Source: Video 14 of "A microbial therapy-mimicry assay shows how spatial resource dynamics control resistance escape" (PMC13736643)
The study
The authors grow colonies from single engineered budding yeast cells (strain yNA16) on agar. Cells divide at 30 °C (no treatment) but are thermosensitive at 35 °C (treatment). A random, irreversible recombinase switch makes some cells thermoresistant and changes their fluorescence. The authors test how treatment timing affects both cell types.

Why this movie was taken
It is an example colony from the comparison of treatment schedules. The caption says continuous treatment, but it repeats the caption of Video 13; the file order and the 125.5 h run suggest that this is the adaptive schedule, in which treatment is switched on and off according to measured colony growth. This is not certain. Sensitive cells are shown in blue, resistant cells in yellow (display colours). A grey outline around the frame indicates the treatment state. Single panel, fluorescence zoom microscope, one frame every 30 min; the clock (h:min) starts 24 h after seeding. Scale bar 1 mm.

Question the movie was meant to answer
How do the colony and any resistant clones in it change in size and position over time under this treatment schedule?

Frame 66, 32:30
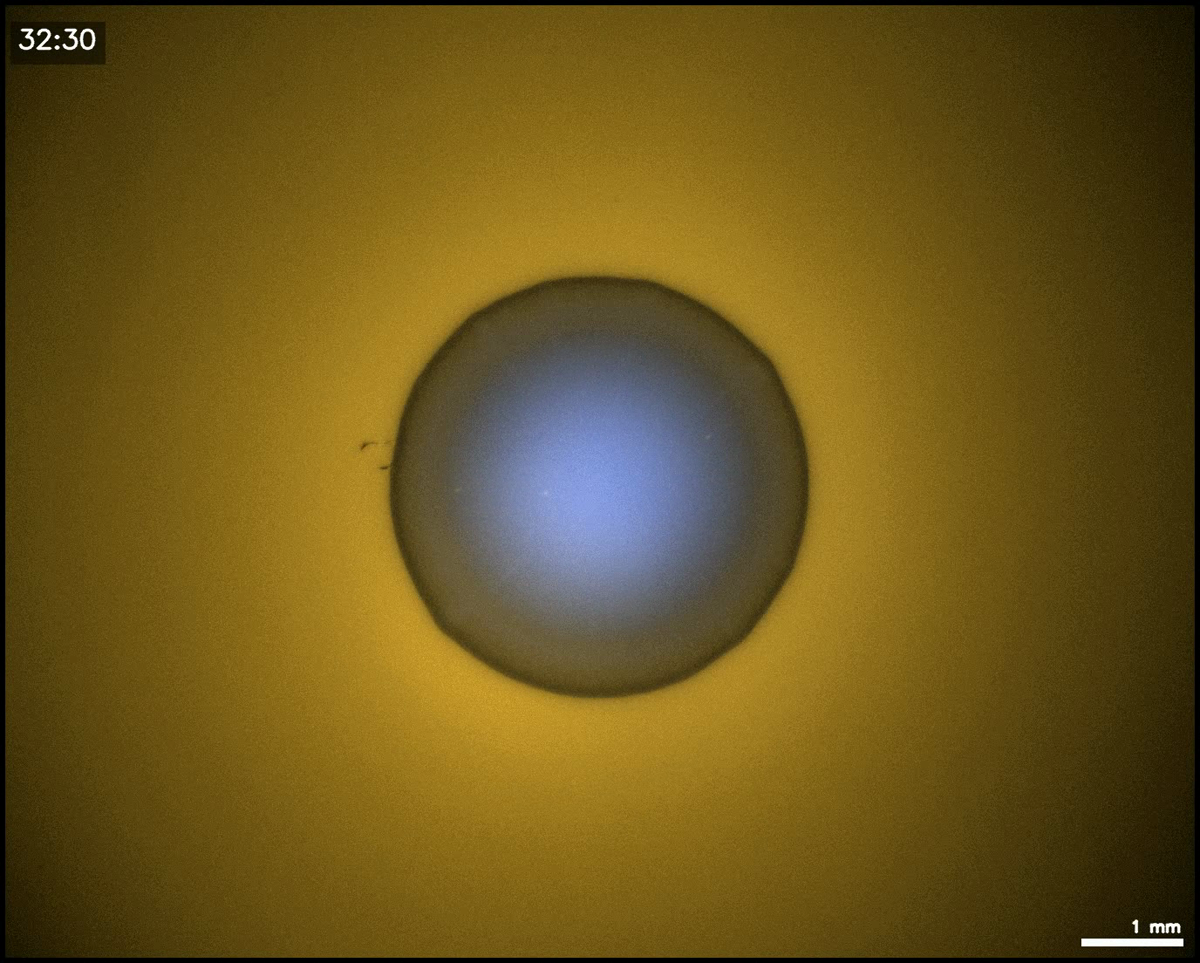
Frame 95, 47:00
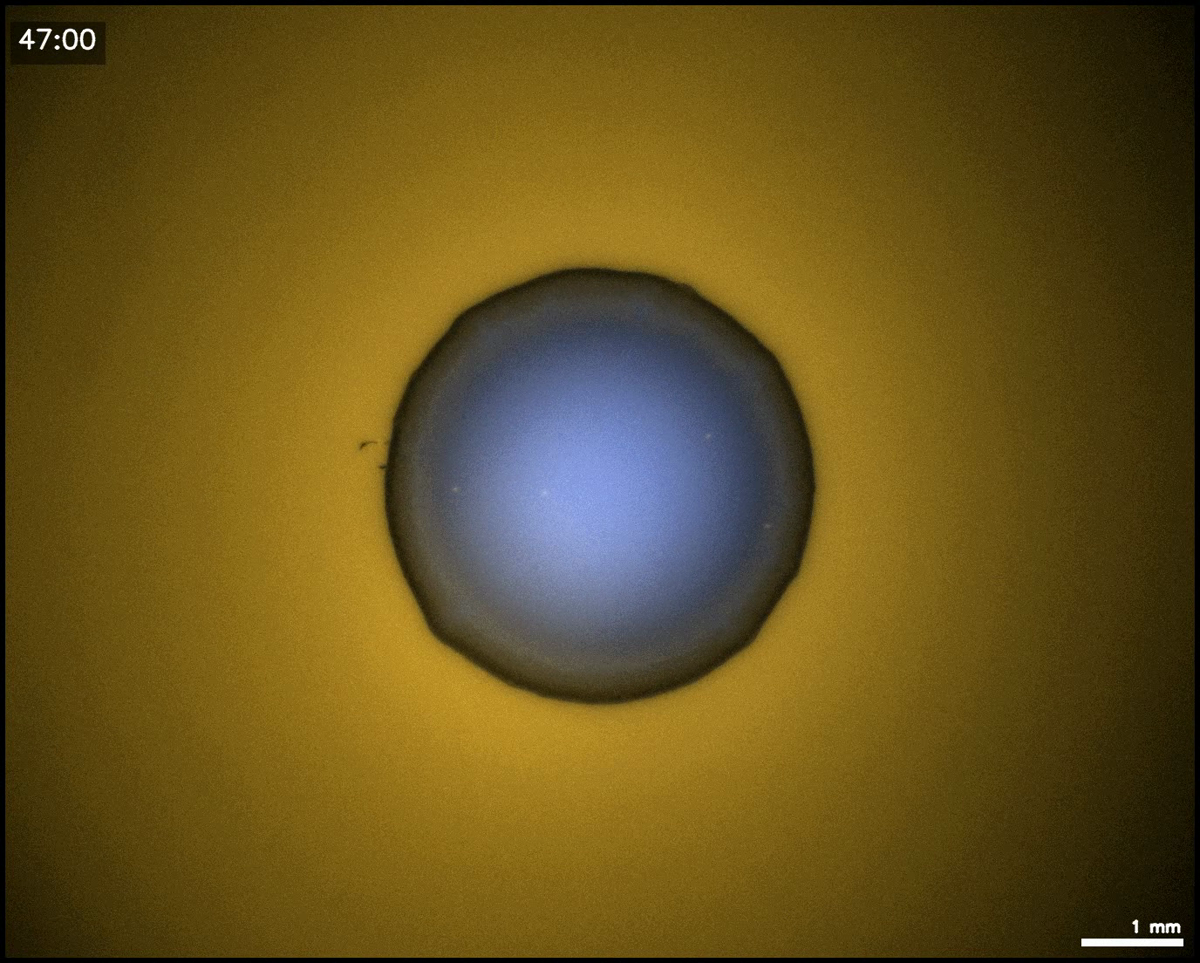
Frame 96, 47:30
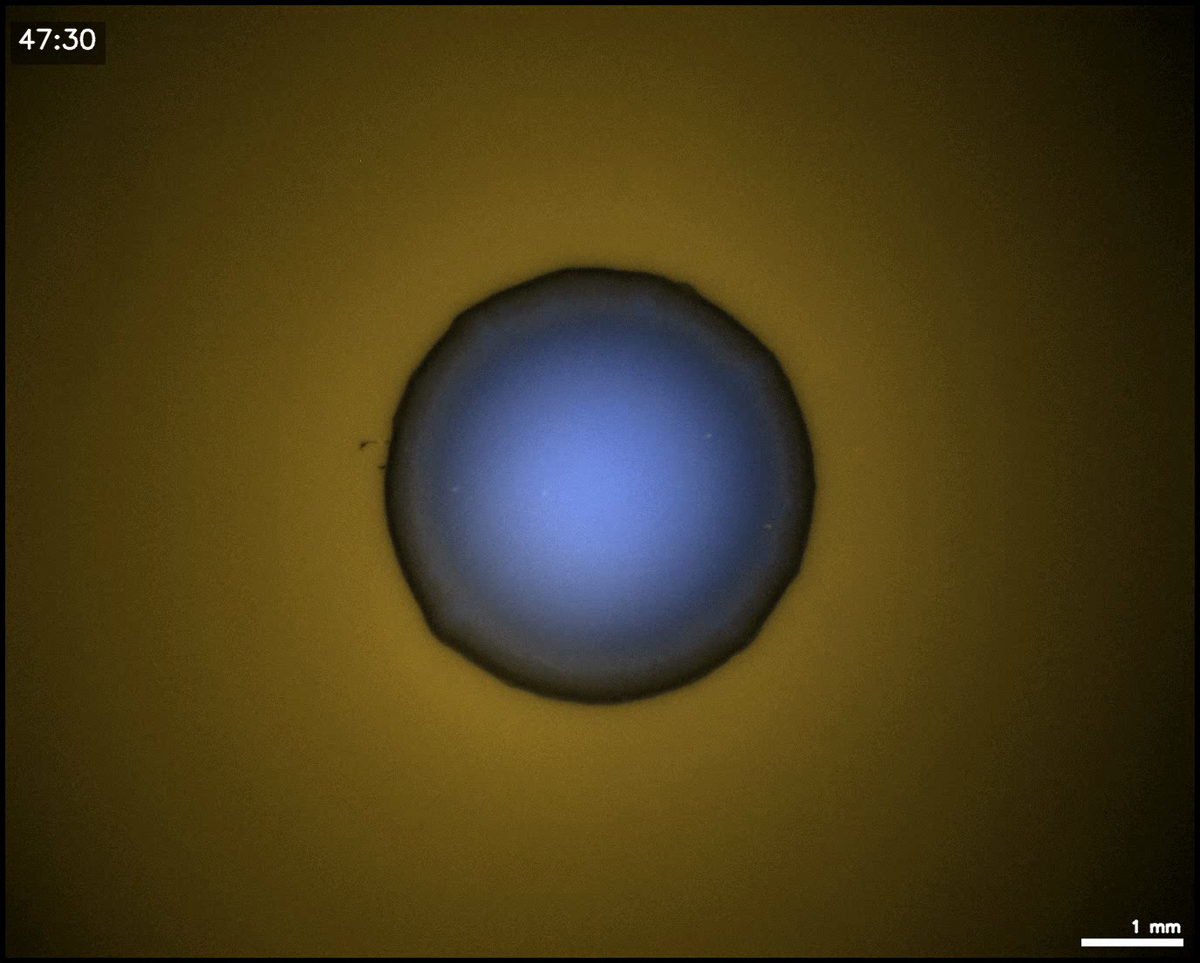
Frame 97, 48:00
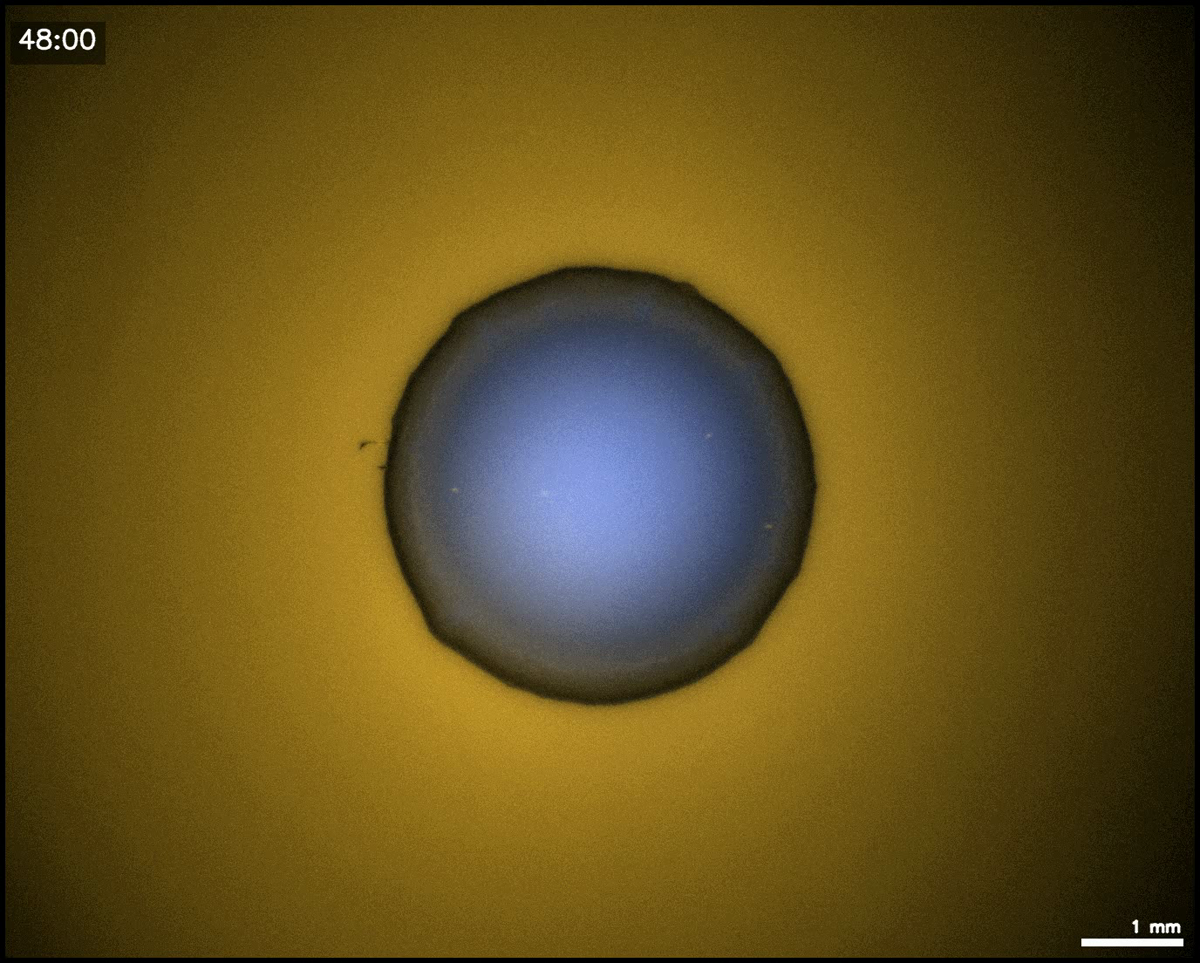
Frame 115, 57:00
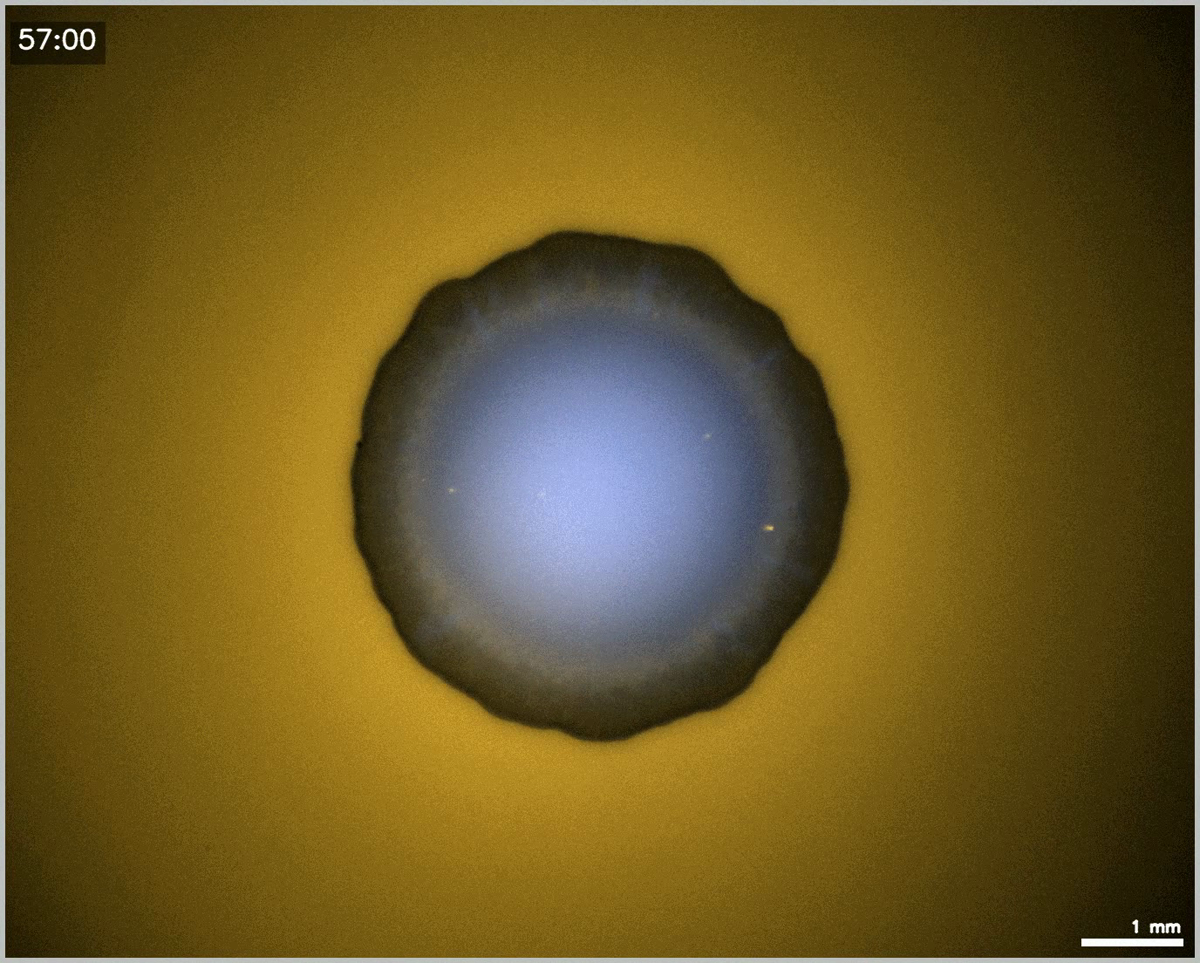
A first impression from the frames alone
Similar long recovery delay (about 17-18 h) after two heat episodes of different length. Seen: after release at 30:30 the rim barely advances until about 48:00-50:00. After release at 70:30 it barely advances until about 88:00. The first heating lasted 12.5 h and the second 16 h, yet the delays look alike. Inference: a delay insensitive to heat duration suggests either a fixed repair or re-synthesis process, or a small surviving fraction that must multiply before the front moves. The second option predicts the scalloped restart. The delay matters because it gives resistant cells a growth window after treatment has ended. The untreated colony of the same study keeps expanding at these ages (earlier notes), so nutrient exhaustion alone is unlikely.

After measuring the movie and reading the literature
Yeast regrowth delay lengthens with heat exposure
After each of two heat treatments this yeast colony needed about 18-21 hours before its edge moved properly again; the two delays look alike here, but across first treatments in six colonies of the same study the delay was longer after longer heat, so it is unlikely to be one fixed recovery time.

Limits first: there is one colony per heat duration, and viability, agar temperature, single-cell behaviour and a second segmentation were not tested. The cause of the delay is therefore inference.

The colony in this movie is heated three times: 18.0-30.5 h, 54.5-70.5 h and from 94 h onward. Tracking its edge along 180 directions confirms what the first reader saw, in 2 of 2 completed releases. The front stalls, passing 10 um/h only 17.5 h after the first release and 18.0 h after the second; 20 um/h takes 20.0 and 21.0 h. The stall is visible by eye and involves the whole rim.

The inference that the delay ignores heat duration does not hold over the study's other schedules. After first exposures outlined as 4.5, 7, 9.5, 12, 12.5 and 15 h, six colonies regain 20 um/h after 11.5, 14.0, 16.0, 20.0, 20.0 and 23.0 h, about 1.1 h more delay per hour of heat. The slope is shallower by half-recovery time, nearly flat up to 9.5 h. The paper's averages point the same way: Supplementary Fig. 1a shows roughly 17 h after a 14-h pulse (n = 12) and 11 h after 7 h (n = 17).

The similarity here has a simpler origin. The schedule is adaptive: heat was kept on until expansion looked arrested, so both releases start from a similarly stopped front, 8.6 and 4.1 um/h, after two long exposures. Against a strict dose law, the second delay is about 3 h shorter than the first-pulse trend predicts. A plateau above about 12 h, history, or scatter are all possible.

The sensitive cells carry a disrupted CDC26 locus, an APC/C subunit needed to leave mitosis. A block that takes longer to reverse the longer it lasts is plausible but untested. Regrowth from few survivors would also lengthen with exposure, but the rise rates vary widely between colonies, the restart is nearly synchronous round the rim, and the authors describe reversible arrest without killing. Slow cooling cannot scale this way, and nutrient exhaustion conflicts with sustained 40 um/h growth after the 14-h pulse.

The paper already states that a substantial regrowth lag gives resistant cells extra time to escape, and models it with a single value. Lag growing with duration of arrest is known in mycobacteria (PMC13155453). What remains is modest: a rough lag-versus-heat relation that the paper's own 2-20 h pulse tests could settle. Its main figures could not be viewed here.

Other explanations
1. Fixed repair or re-synthesis time (the first reader's option 1). Against: 6-colony dose series and Supplementary Fig. 1a. For: within this colony 2 of 2 delays are nearly equal, and repeats of equal pulses are similar. Probability over the whole range 0.07; plateau above about 12 h 0.35.
2. Few survivors that must multiply (option 2). For: speed rises near exponentially in this colony (0.34 and 0.23 per h, r2 about 1.0), the lag grows with heat, and the restart is mildly scalloped. Against: the fitted rise rates are not one constant division rate (0.05 to 0.34 per h over the colonies); the restart is nearly synchronous round the rim (IQR 0.5 h, then 2 h); the authors describe reversible arrest without killing. Viability untested. This option predicts a delay that grows with exposure, so it would not explain an insensitive one. Probability as main cause 0.25.
3. Slow cooling of the agar. A fixed cooling time cannot give 11.5-23 h. A thermocouple was used; I saw no trace. Probability 0.02.
4. Nutrient exhaustion. Against: the single 14-h-pulse colony, left at 30 C, resumes and holds about 40 um/h for some 40 h. It may explain lower later peaks. Probability 0.03.
5. Tracking or display artefact. Against: visible by eye and the same tracker finds fast growth; no second segmentation was run. Probability 0.02.
6. Run-to-run differences that happen to line up with dose. One colony per dose cannot exclude this alone; the paper's n = 12 and n = 17 averages make it unlikely. Probability 0.05.

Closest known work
Nearest opened: PMC13155453. In Mycobacterium smegmatis the lag after removal of a growth-arresting inhibitor increases with exposure time and not dose, while after saline starvation it is constant. Same: lag grows with duration of a reversible arrest. Different: bacteria, liquid culture, chemical arrest, no colony front.
PMC13736643 (source, opened): reports and models the regrowth lag and its consequence for escape; no lag-versus-duration curve found in what I could read.
Not opened, search extract only: PMC12642563 (yeast arresters and recoverers), PMC8517191 (bacterial microcolonies after pH pulses), PMC1847674 and PMC9514617 (CDC26 as APC/C subunit; recovery from mitotic arrest), PMC9789051 (related yeast synthetic-mutation system).
Left as new: only the rough lag-versus-heat relation for this yeast front, itself implied by the two panels of Supplementary Fig. 1a.

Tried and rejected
Edge tracking of the 11.5-h movie failed in some sectors (colony shift, resistant domes): 65 of 180 angles were used for the fit, and later cycles dropped. With a looser set of angles the crossing was 20.5-21.0 h rather than 20.0 h. In the 14-h-pulse movie 144 angles gave 23.0 h and all angles 22.5 h. The 9-h movie used 176 angles. Tracks beyond about 4.3 mm radius were ignored. A second, threshold-based segmentation was started but not completed, so none supports the numbers. Back-extrapolation to a surviving fraction was not pursued, because front speed is not a cell count.
Against a simple dose law: the 4.5-h front never fell below about 15 um/h in its first two cycles, so its value depends on threshold; half-recovery times (14.5, 15.5, 16, 20.5, 21, 23 h) keep the order but with a shallower slope, and are almost flat from 4.5 to 9.5 h; half recovery in this movie is 21.0 h after both 12.5 and 16 h heat. In the 4-, 6.5- and 9-h schedules heat returned 17.5 h after release, truncating their peaks.
Repeated equal pulses gave similar lags (6.5-h movie: 14.0, 13.0, 13.0 h; 4-h movie: 11.5, 12.0 h, then 9.5 h in a cycle where the track may be failing; 9-h movie: 16.0, 16.5 h, then 18.0 h in a cycle disturbed by resistant growth), so no general shortening with history. Outlined heat is 0.5-1 h longer than the nominal caption values.

